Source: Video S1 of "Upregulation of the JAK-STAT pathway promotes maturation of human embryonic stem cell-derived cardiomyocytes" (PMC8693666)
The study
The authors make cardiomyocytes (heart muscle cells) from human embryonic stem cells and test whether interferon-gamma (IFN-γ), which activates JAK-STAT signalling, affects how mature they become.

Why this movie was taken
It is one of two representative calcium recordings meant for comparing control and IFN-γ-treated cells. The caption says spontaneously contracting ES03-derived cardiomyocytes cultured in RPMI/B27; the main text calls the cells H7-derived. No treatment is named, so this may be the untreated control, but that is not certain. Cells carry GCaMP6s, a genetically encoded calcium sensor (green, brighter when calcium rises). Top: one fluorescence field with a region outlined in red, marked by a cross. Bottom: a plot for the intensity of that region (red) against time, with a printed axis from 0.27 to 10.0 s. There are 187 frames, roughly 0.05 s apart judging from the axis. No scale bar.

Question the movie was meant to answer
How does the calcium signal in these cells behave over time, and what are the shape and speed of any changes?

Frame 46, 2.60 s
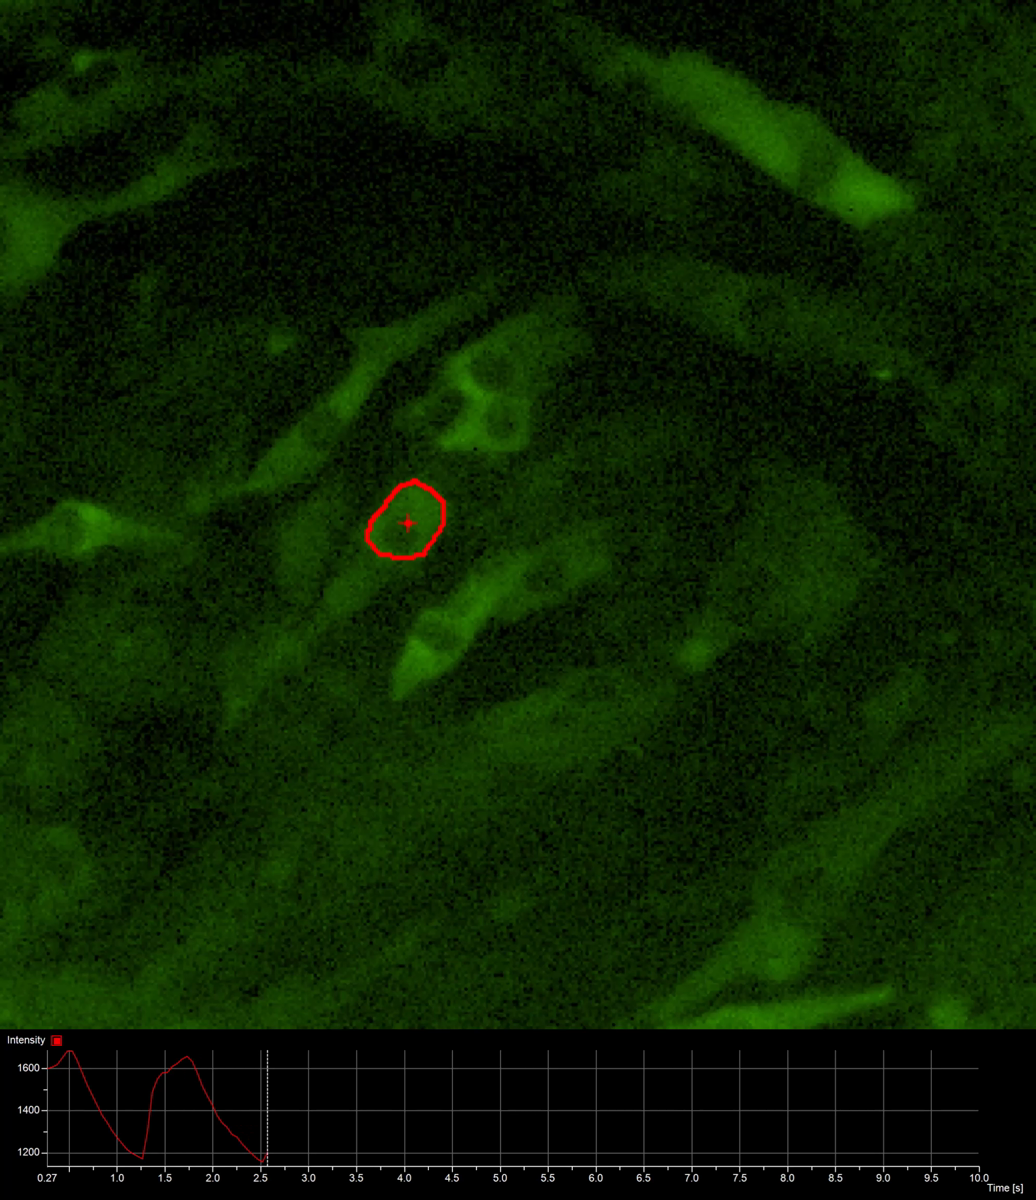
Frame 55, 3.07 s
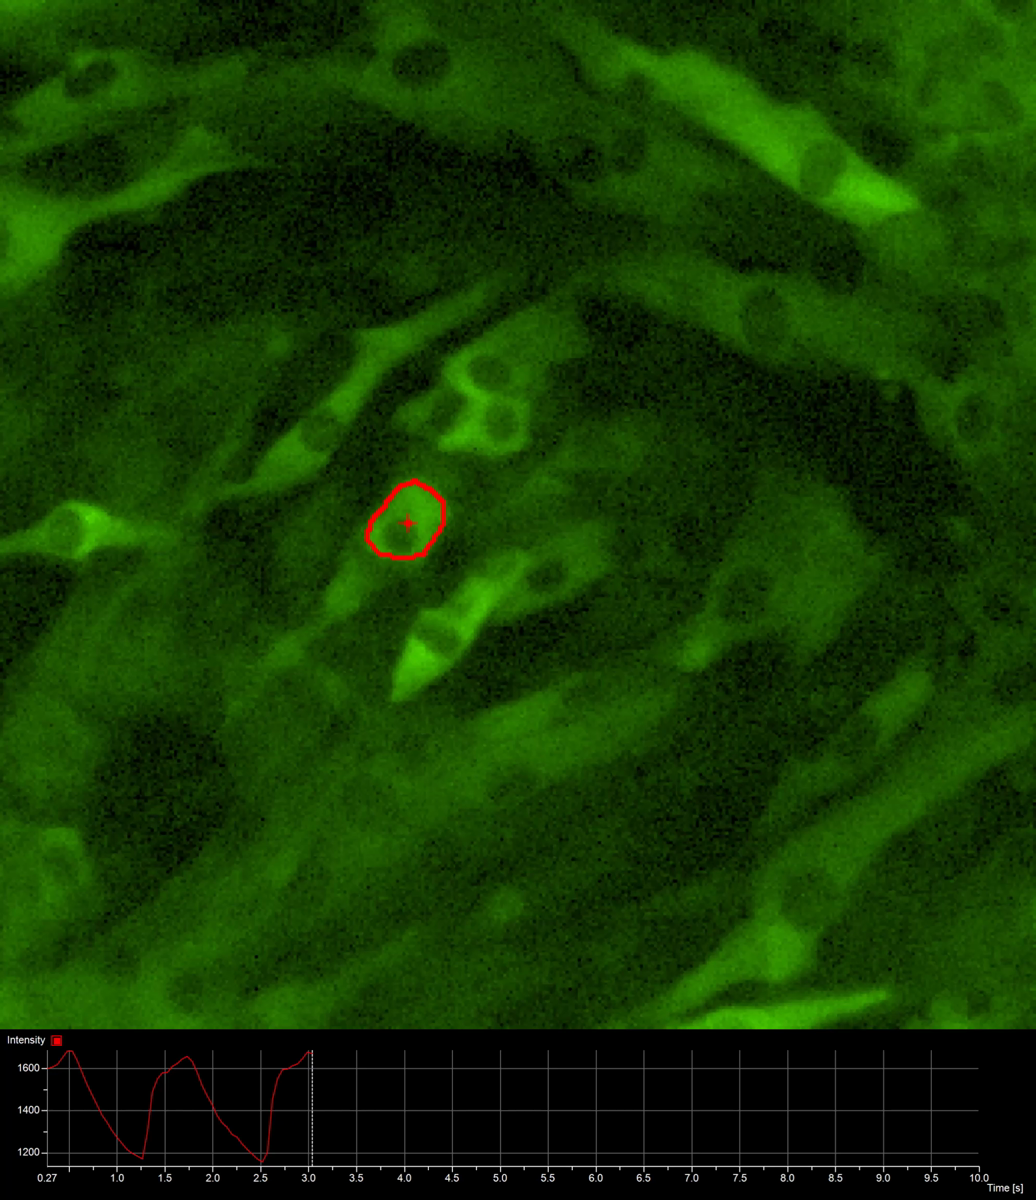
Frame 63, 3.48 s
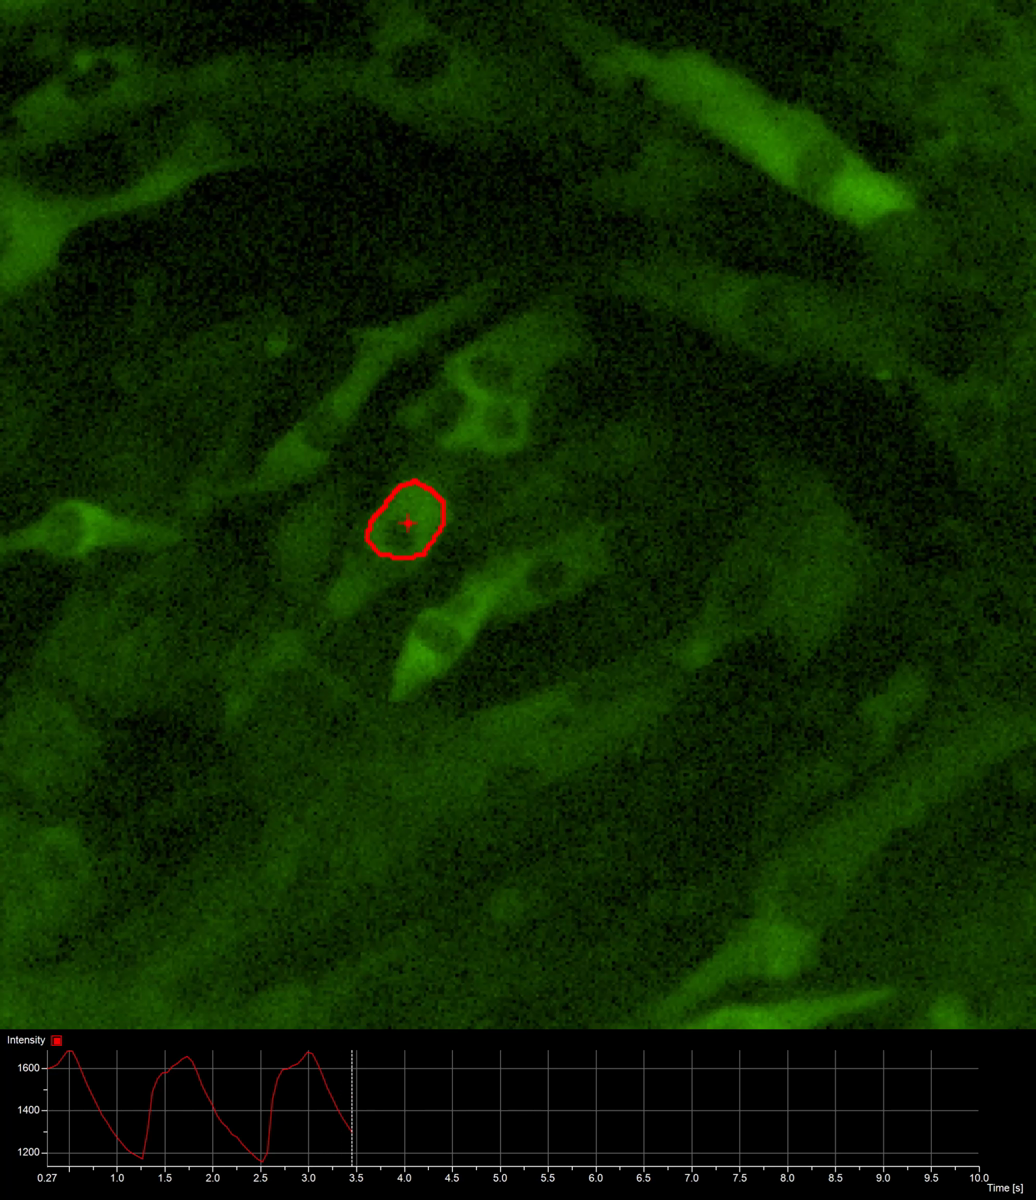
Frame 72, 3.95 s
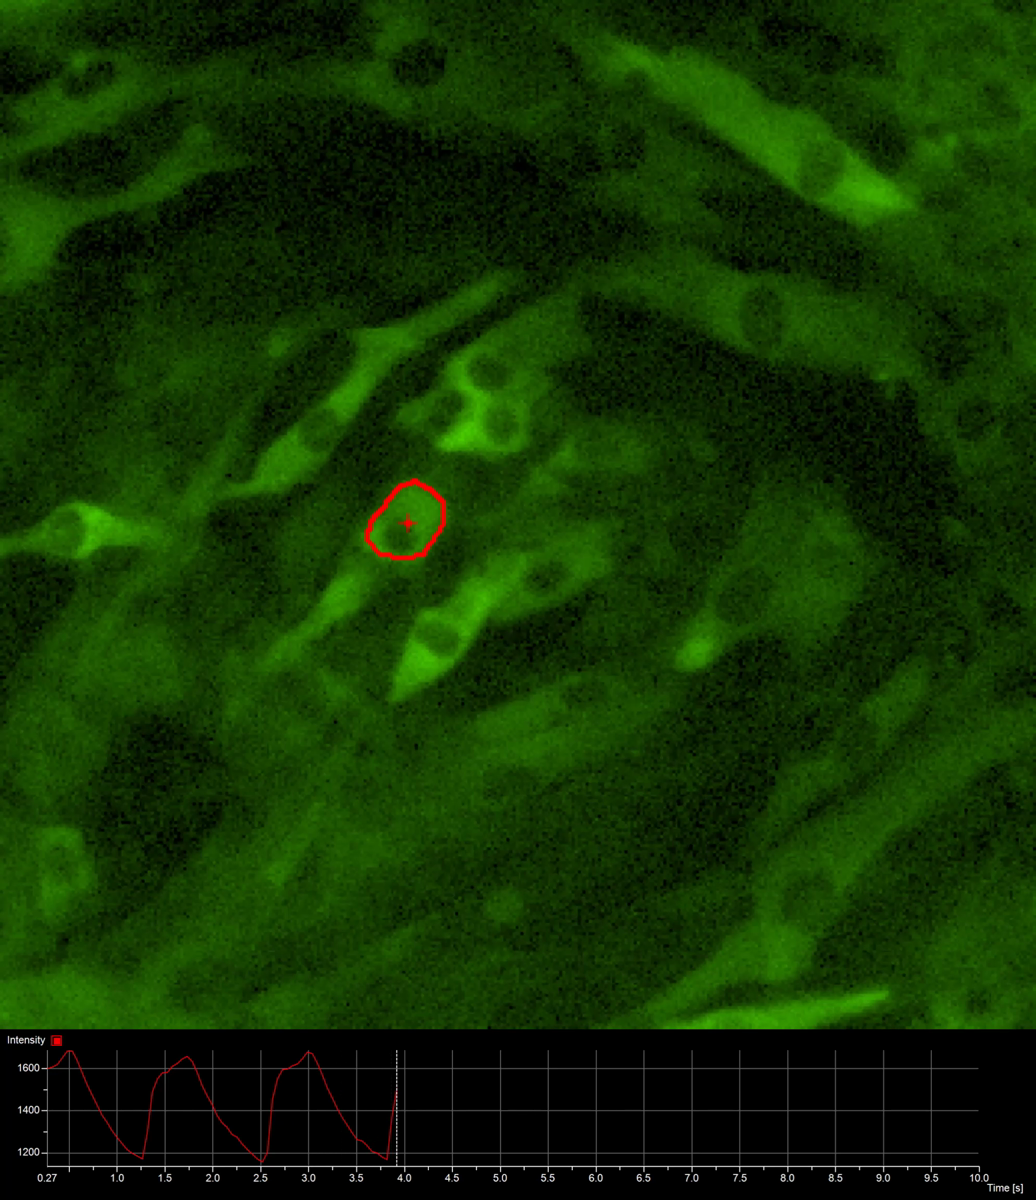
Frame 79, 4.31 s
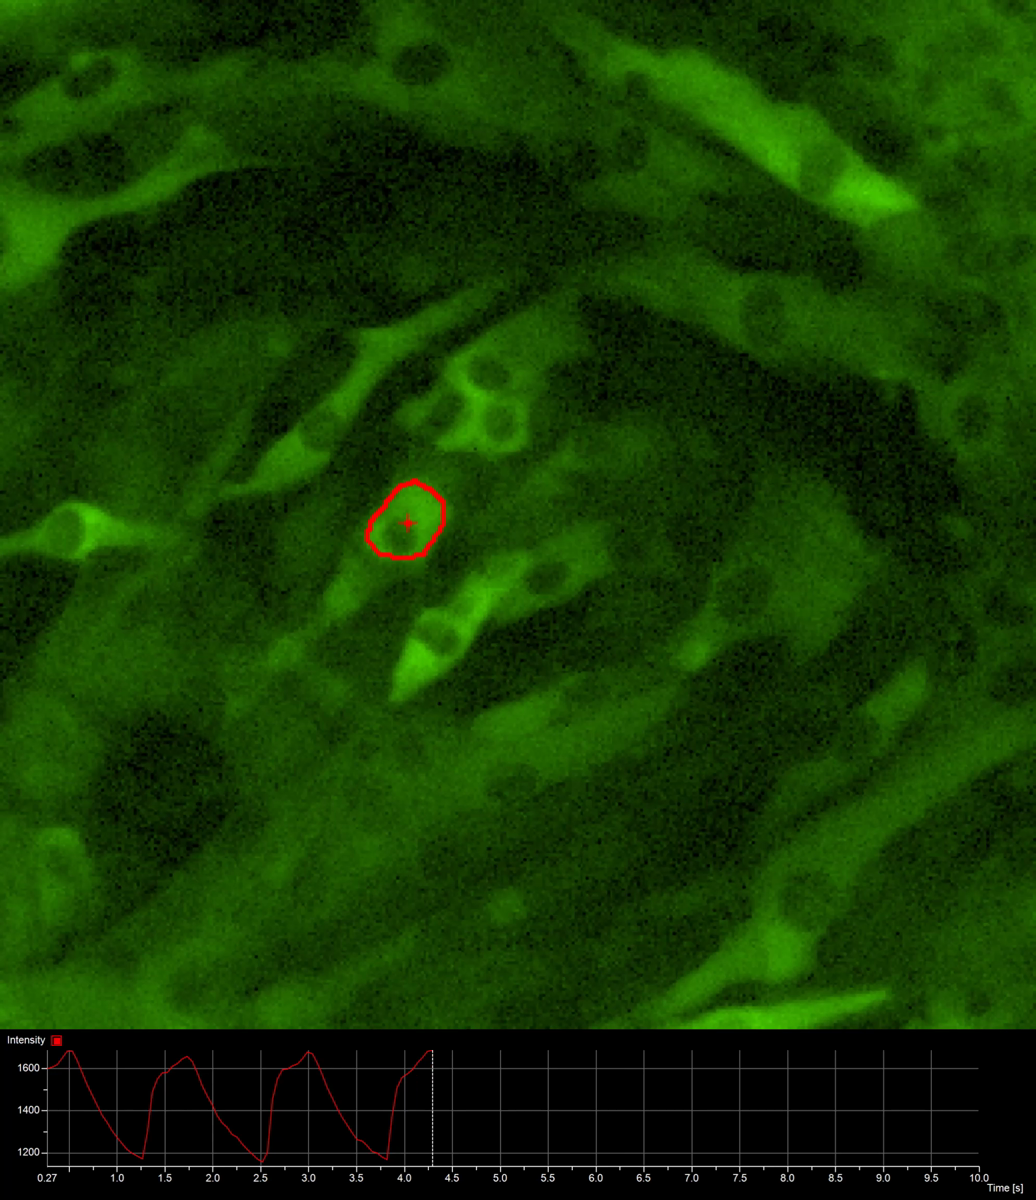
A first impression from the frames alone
One cell cluster repeatedly releases calcium locally, late in relaxation, at two favoured sites. Seen: the patch brightens abruptly near 2.35, 5.1, 6.3 and 9.85 s and the limb near 2.45, 3.8 and 7.5 s, while the surrounding layer is still dimming. The kymograph shows several of these as bright steps before the synchronous upstroke. Only near 2.35-2.45 s do both sites brighten in the same interval; otherwise one or the other fires, and none is clear before the eighth beat. Established: ryanodine-receptor clusters recover during diastole, and spontaneous sparks occur in human stem-cell-derived cardiomyocytes (PMC3567046). Inference: the store here is leaky or heavily loaded, so favoured sites fire late in recovery without a cell-wide wave. A maturation study that reads one whole-region trace would miss this, because the outlined trace stays smooth.

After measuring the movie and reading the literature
Heart-cell spots fire before the beat
In one sheet of beating stem-cell-derived heart cells, small spots in a few cells sometimes brighten with calcium shortly before the beat, and after 8 of 11 such events the first rise of the next beat at that spot was lower than usual.

What is untested comes first: there is no drug, voltage record or reference dye here, and at 52 ms per frame a release just before the beat is hard to tell from an early start of the beat.

The first reader saw one cell cluster brighten locally before the beat. The brightening is real. The patch steps up at frames 41, 95, 118-119 and 186, the limb at 43, 139-141 and weakly at 69-70, while the adjacent nucleus, rim and background keep falling. Movement is under one pixel, nothing is saturated, and duplicated frames lie elsewhere. A place-blind test found nine brightening blobs and one dimming blob. It is not special to one cluster: a cell foot and two processes do it too, and at frame 119 three sites brighten together.

Lead times divide the events. Four of the 11 followed by a beat lead the field by three to five frames, as local release should. Seven lead by one or two frames and could be early onset.

The next beat at the same spot adds something. Its first peak is below every other beat of that spot in 8 of 11 cases: patch 3 of 3, foot 2 of 2, upper process 2 of 2, lower process 1 of 1, but limb 0 of 3. The mean is -6.3%, with p=0.0004 when whole beats are permuted, and -6.0% after dividing by a surrounding ring. The test was chosen after looking. Other measurements weaken it. The plateau is near normal (-0.8%, 3 of 11, p=0.11), only foot and lower process stay low, and just 2 of the 4 clearly early events are followed by a low peak. A whole-field tile scan leans the same way through nine tiles, with a weak overall correlation.

Local store release late in relaxation remains the best reading of the steps (inference). Brief local refractoriness would lower the next first peak, but so would a release spread out by early onset; I rate these about equal. A leaky or overloaded store is not shown.

The IFN-γ movie has two such steps and a small bump, and no clear lower next peak (0 of 3). One field each permits no comparison of treatments.

The source paper scores whole-cell traces; Fig 6, S6 and 7 and the text show no local release. Repeated sparks at fixed sites in human stem-cell cardiomyocytes are published, as are spark refractoriness and smaller systolic release after drug-induced waves. So the steps are ordinary in kind; only the same-spot next-beat effect is possibly new. Fast confocal imaging with ryanodine, nifedipine and simultaneous voltage would decide.

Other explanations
1. Early, uneven onset of the same beat, including L-type entry during pacemaker depolarisation: the site starts 1-2 frames early, so its release is spread out and its first peak is lower while the plateau is normal. For: leads of 1-2 frames in 7 of 11, three cells together at 119, early-only deficit. Against: patch at 41 and foot at 91 lead by 5 frames and are still followed by peaks of -4.9% and -7.0%; 4 of 11 lead by 3 or more. About 20% for the events, about 40% for the lower first peak.
2. InsP3-receptor release: possible; known in ESC-derived cardiomyocytes (PMC3883750, abstract only); no evidence either way. About 8%.
3. Motion, focus or compression artefact: shifts under 1 px, 9:1 brightening to dimming, static surroundings. About 2%.
4. For the lower peak: chance or choice of sites and window after looking. Whole-beat permutation p=0.0004 for the chosen window, 0.0016 for the 10-frame mean, 0.11 for the plateau. About 15%.

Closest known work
Nearest: PMC3567046 (opened): spontaneous calcium sparks in human iPSC-cardiomyocytes, repeatedly at the same site, also during transients; nifedipine cut frequency 61%. Same: repeated favoured sites in human stem-cell cardiomyocytes. Different: confocal fluo-4 line scans; passages read do not measure the next beat at the firing site. Left as new: only a possible lower first peak at that site on the next beat.
PMC5796647 (opened): late sparks and recovery from refractoriness in isolated heart-muscle cells. Same: local refractoriness. Different: systolic late sparks, mature cells.
PMC6062622 (opened): diastolic waves in rat trabeculae with isoproterenol plus caffeine leave less calcium for systole. Same direction; different: drugs, adult tissue, waves.
PMC13466060 (opened): states local calcium releases were reported in iPSC-cardiomyocytes (its ref 2, not read).
PMC6203247 (opened): GCaMP6s knock-in stem-cell line; no match for spark, subcellular, local or ryanodine.
PMC5612473 (abstract only): local diastolic releases in sinoatrial cells.

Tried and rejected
Lower plateau after events: -0.8%, 3 of 11, p=0.11, so a lasting deficit is rejected except at foot and lower process. Lower next peak in movie 2: 0 of 3 clear. Graded recovery with lead time: patch order fits but the limb does not and n is too small; dropped. Phase-matched detector with per-pixel noise missed the patch; with a fixed threshold it gave 91 positive and 32 negative blobs, not specific enough. Effect on beat interval: 24.3, 24.4, 24.0, 24.4, 23.3, 24.4 frames, no pattern. One continuous wave from patch to limb: not clear at y395-410. A check event amplitudes at frames 95 and 69 include the upstroke frame and are not used. Ring control at foot, beat 143, is itself 3.7% low.

